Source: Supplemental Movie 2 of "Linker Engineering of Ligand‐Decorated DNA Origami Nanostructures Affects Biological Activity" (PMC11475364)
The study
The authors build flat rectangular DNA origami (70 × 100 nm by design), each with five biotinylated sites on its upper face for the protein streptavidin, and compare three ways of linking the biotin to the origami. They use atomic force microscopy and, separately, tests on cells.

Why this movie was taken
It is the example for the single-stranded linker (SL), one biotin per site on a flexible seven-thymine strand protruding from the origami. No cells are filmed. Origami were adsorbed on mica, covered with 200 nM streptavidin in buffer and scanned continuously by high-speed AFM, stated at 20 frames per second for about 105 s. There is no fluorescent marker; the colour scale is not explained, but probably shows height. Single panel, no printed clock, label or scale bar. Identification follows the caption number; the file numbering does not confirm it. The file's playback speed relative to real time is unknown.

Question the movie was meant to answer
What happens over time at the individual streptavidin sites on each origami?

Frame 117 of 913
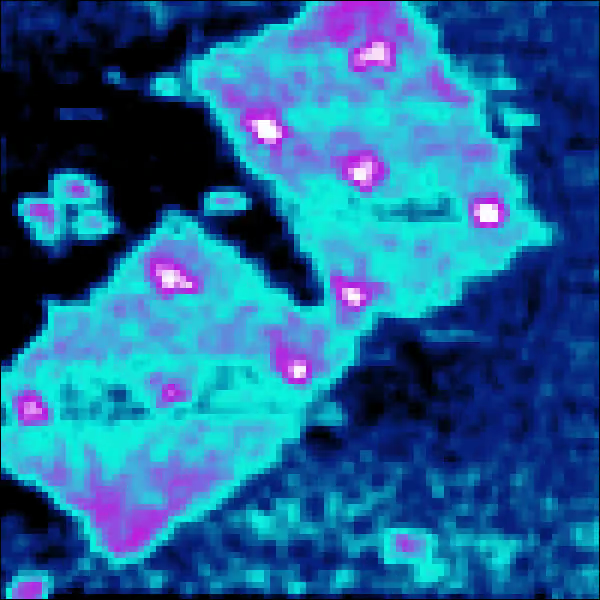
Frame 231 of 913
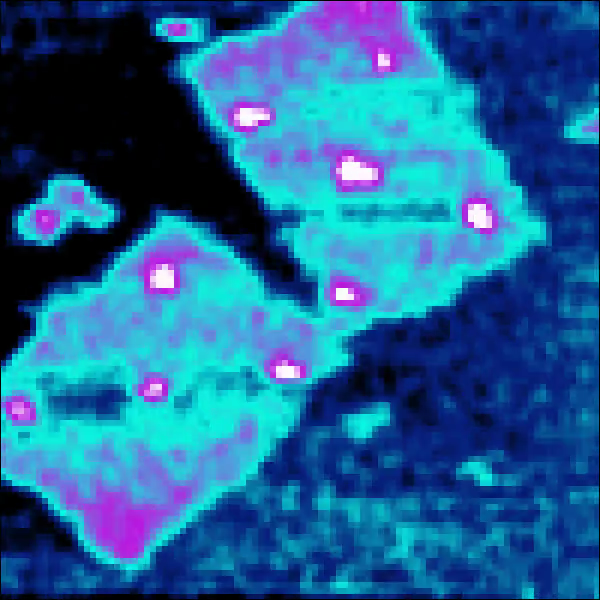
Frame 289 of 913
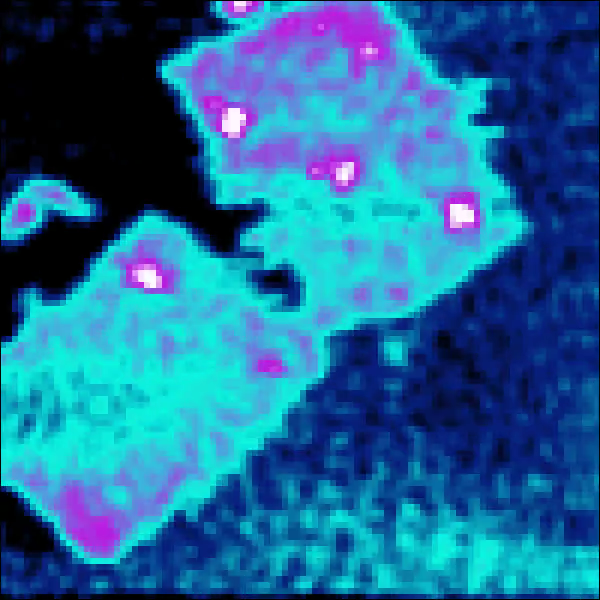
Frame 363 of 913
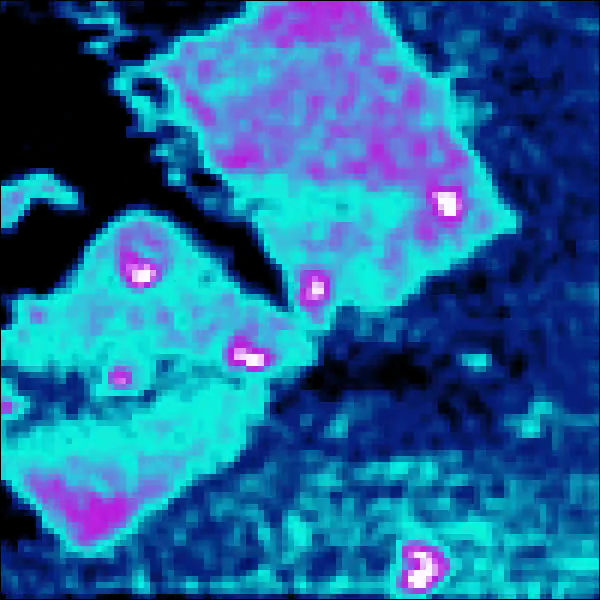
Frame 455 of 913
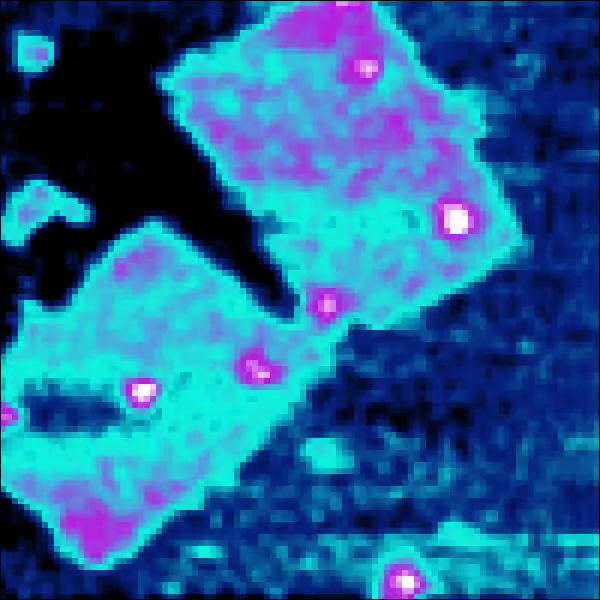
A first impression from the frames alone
Single-biotin sites fall into two classes: recycling sites and sites that stay empty. Frames and notes: the lower bottom-corner site loses its compact peak near frame 25, the upper left near 353 and the upper centre near 359. None regains a lasting peak, while six other sites keep refilling from the same solution. The upper centre had refilled earlier, so its biotin worked at first. Established knowledge: streptavidin at 200 nM should find an accessible biotin quickly. Inference: the later failure is a switch to a non-binding state, for example a pulled-out biotin staple, a cut tether, or a biotin folded under or blocked by a biotin-saturated or damaged protein fragment. The tip may therefore break either the biotin bond (reversible) or the strand anchorage (irreversible).

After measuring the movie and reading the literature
Some protein docking sites stop refilling
On DNA sheets scanned by a fast atomic force microscope, six of ten single-biotin docking spots kept losing and regaining their protein to the end, while three emptied and did not refill during the rest of the recording.

Not tested first: nothing here shows whether the biotin strand survives at an emptied site, and scan force was not varied. The cause stays open.

Two origami sheets carry ten single-biotin sites under a rapidly scanning tip in free streptavidin. I converted colours to height, registered each sheet and traced every site.

The observation holds. Three of ten sites drop abruptly at frames 25, 351 and 359 and stay at bare-sheet level to frame 913. In 277-280 later frames neither upper site exceeds 632, while proteins at other sites on the same sheet are plainly detected. Six sites keep refilling, one of which ends in an ambiguous 70-frame vacancy; a seventh refilled before it drifted out. Completed vacancies average 20 frames and never exceed 116.

One exponential cannot hold both groups. A class that never refills fits better than one broad distribution by 7.5 log units, but resampling sites leaves that lead short of decisive, and it vanishes if only the upper-centre site is kept as lost. That site alone among the three had clearly emptied and refilled before.

The other movies help. With the other single-biotin linker, two of six sites fall fully silent; one refilled twelve times after vacancies of at most 16 frames, then stayed empty for 1,828, which by itself favours a true switch. A third is unclear and a fourth declines gradually while still refilling. With two biotins, none of five sites is lost.

So the inference is half right. Supported, not proven: some single-biotin sites switch to a state that does not rebind while neighbours refill. Not shown: that the strand was pulled out. Emptied sites look like refillable vacancies; shielded biotin, lost strand and blocked site all remain.

The paper plots part of this: falling mean occupancy and one uncommented trace that stops refilling. It discards end intervals from its off-times, which removes these vacancies. The nearest paper opened, its reference 6 (PMC7496922), already shows a single-biotin site empty for 350 s and proposes a biotin-shielding spacer. What is left is the side-by-side comparison and a rough rate: 0.011 per second if a frame is 50 ms (95% 0.002-0.031), against 0.15 for all departures and a published constant of 0.01. Three events and an uncertain clock make that match suggestive only. Synchronised tip bursts were not established.

Tracing the paper's 287 single-biotin sites with end intervals kept would settle the kinetics; a hybridisation probe after scanning would tell broken from shielded.

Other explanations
1. One broad or graded vacancy distribution instead of two classes (about 30%). For: lognormal not decisively worse over resampled sites; CL bottom corner is graded. Against: CL right alone prefers absorbing by 8 logL; upper-centre goes from a 24-frame vacancy to over 554 frames.

Molecular causes, none tested (shares of the cause, given shutdown):
2. Shielded biotin: spacer snapped into a folded or adsorbed form (about 40%). For: proposed by Kielar et al.; fits the graded CL site. Against: no recovery at the lost SL sites; CL has no T7 spacer and shuts down too.
3. Staple or tether physically lost (about 35%). For: complete silence; the bidentate sheet is spared. Against: no pit, though one missing staple may be below resolution.
4. Biotin blocked by a damaged protein fragment (about 15%). Against: no residual bump.

5. Display or levelling artefact (under 5%). The upper-sheet background rises near 359, apparently from line levelling (inference), but same-sheet peaks are still detected and losses are abrupt.
6. Drift off the field: true only for lower left.
7. One event removing upper-left and upper-centre together (8 frames apart): cannot tell. Edge streaks were already present at 335 and as strong at 43-103 without loss.

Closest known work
PMC7496922 (Kielar 2020; opened; main text, its supplements not seen) is nearest: same chemistry, HS-AFM up to 70 Hz line rate, T4 spacers. Same: a single-biotin site empties at 250 s and stays empty for 350 s; bidentate sites refill; the authors propose a tether that snaps back and shields biotin, and say k_off,tip mixes dissociation, rebinding and affinity change. Differs: no vacancy-length test; silence is put down to the tip preventing binding; shielding is offered to explain yield recovery. Left as new: refilling and silent single-biotin sites on one sheet at the same time, and a rough rate for shutdown.

PMC11475364 (source; opened): occupancy decay and one uncommented trace.

PMC12257290 (passages read): streptavidin density on origami imaged dry; no turnover found in them.

PMC6321339 (abstract only): light-driven depletion of DNA-PAINT binding sites on origami; same logic, different cause.

PMC7096159 (abstract only): unbinding force depends on geometry.

Searches for staple pull-out by scanning gave nothing closer.

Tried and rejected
Against my reading: absorbing over lognormal is not decisive over resampled sites (positive in 93.5%), and ties when upper-centre is the only lost site kept. CL upper-left was first counted as silent; withdrawn because 31 of 491 later samples exceed 690, against 7 of 491 at a never-occupied corner. The lead of 14 logL from a check is replaced by 7.5.

Synchronised departures as a sign of tip-force bursts: pairs within 6, 10 and 20 frames do not exceed shuffled times (p=0.18, 0.25, 0.54); p=0.03 at 40 frames, not robust to four windows.

Edge streaks as the cause of the double loss: similar or stronger at 43-103 without loss.

Pit or stump at lost sites: neither found.

Mislabelled linker (Fig 2B shows a similar CL pair): different field, so no evidence of it; identity rests on the caption number.

Single exponential for all vacancies: rejected, chance 1e-4 that all 41 completed vacancies stay at or below 116 frames.

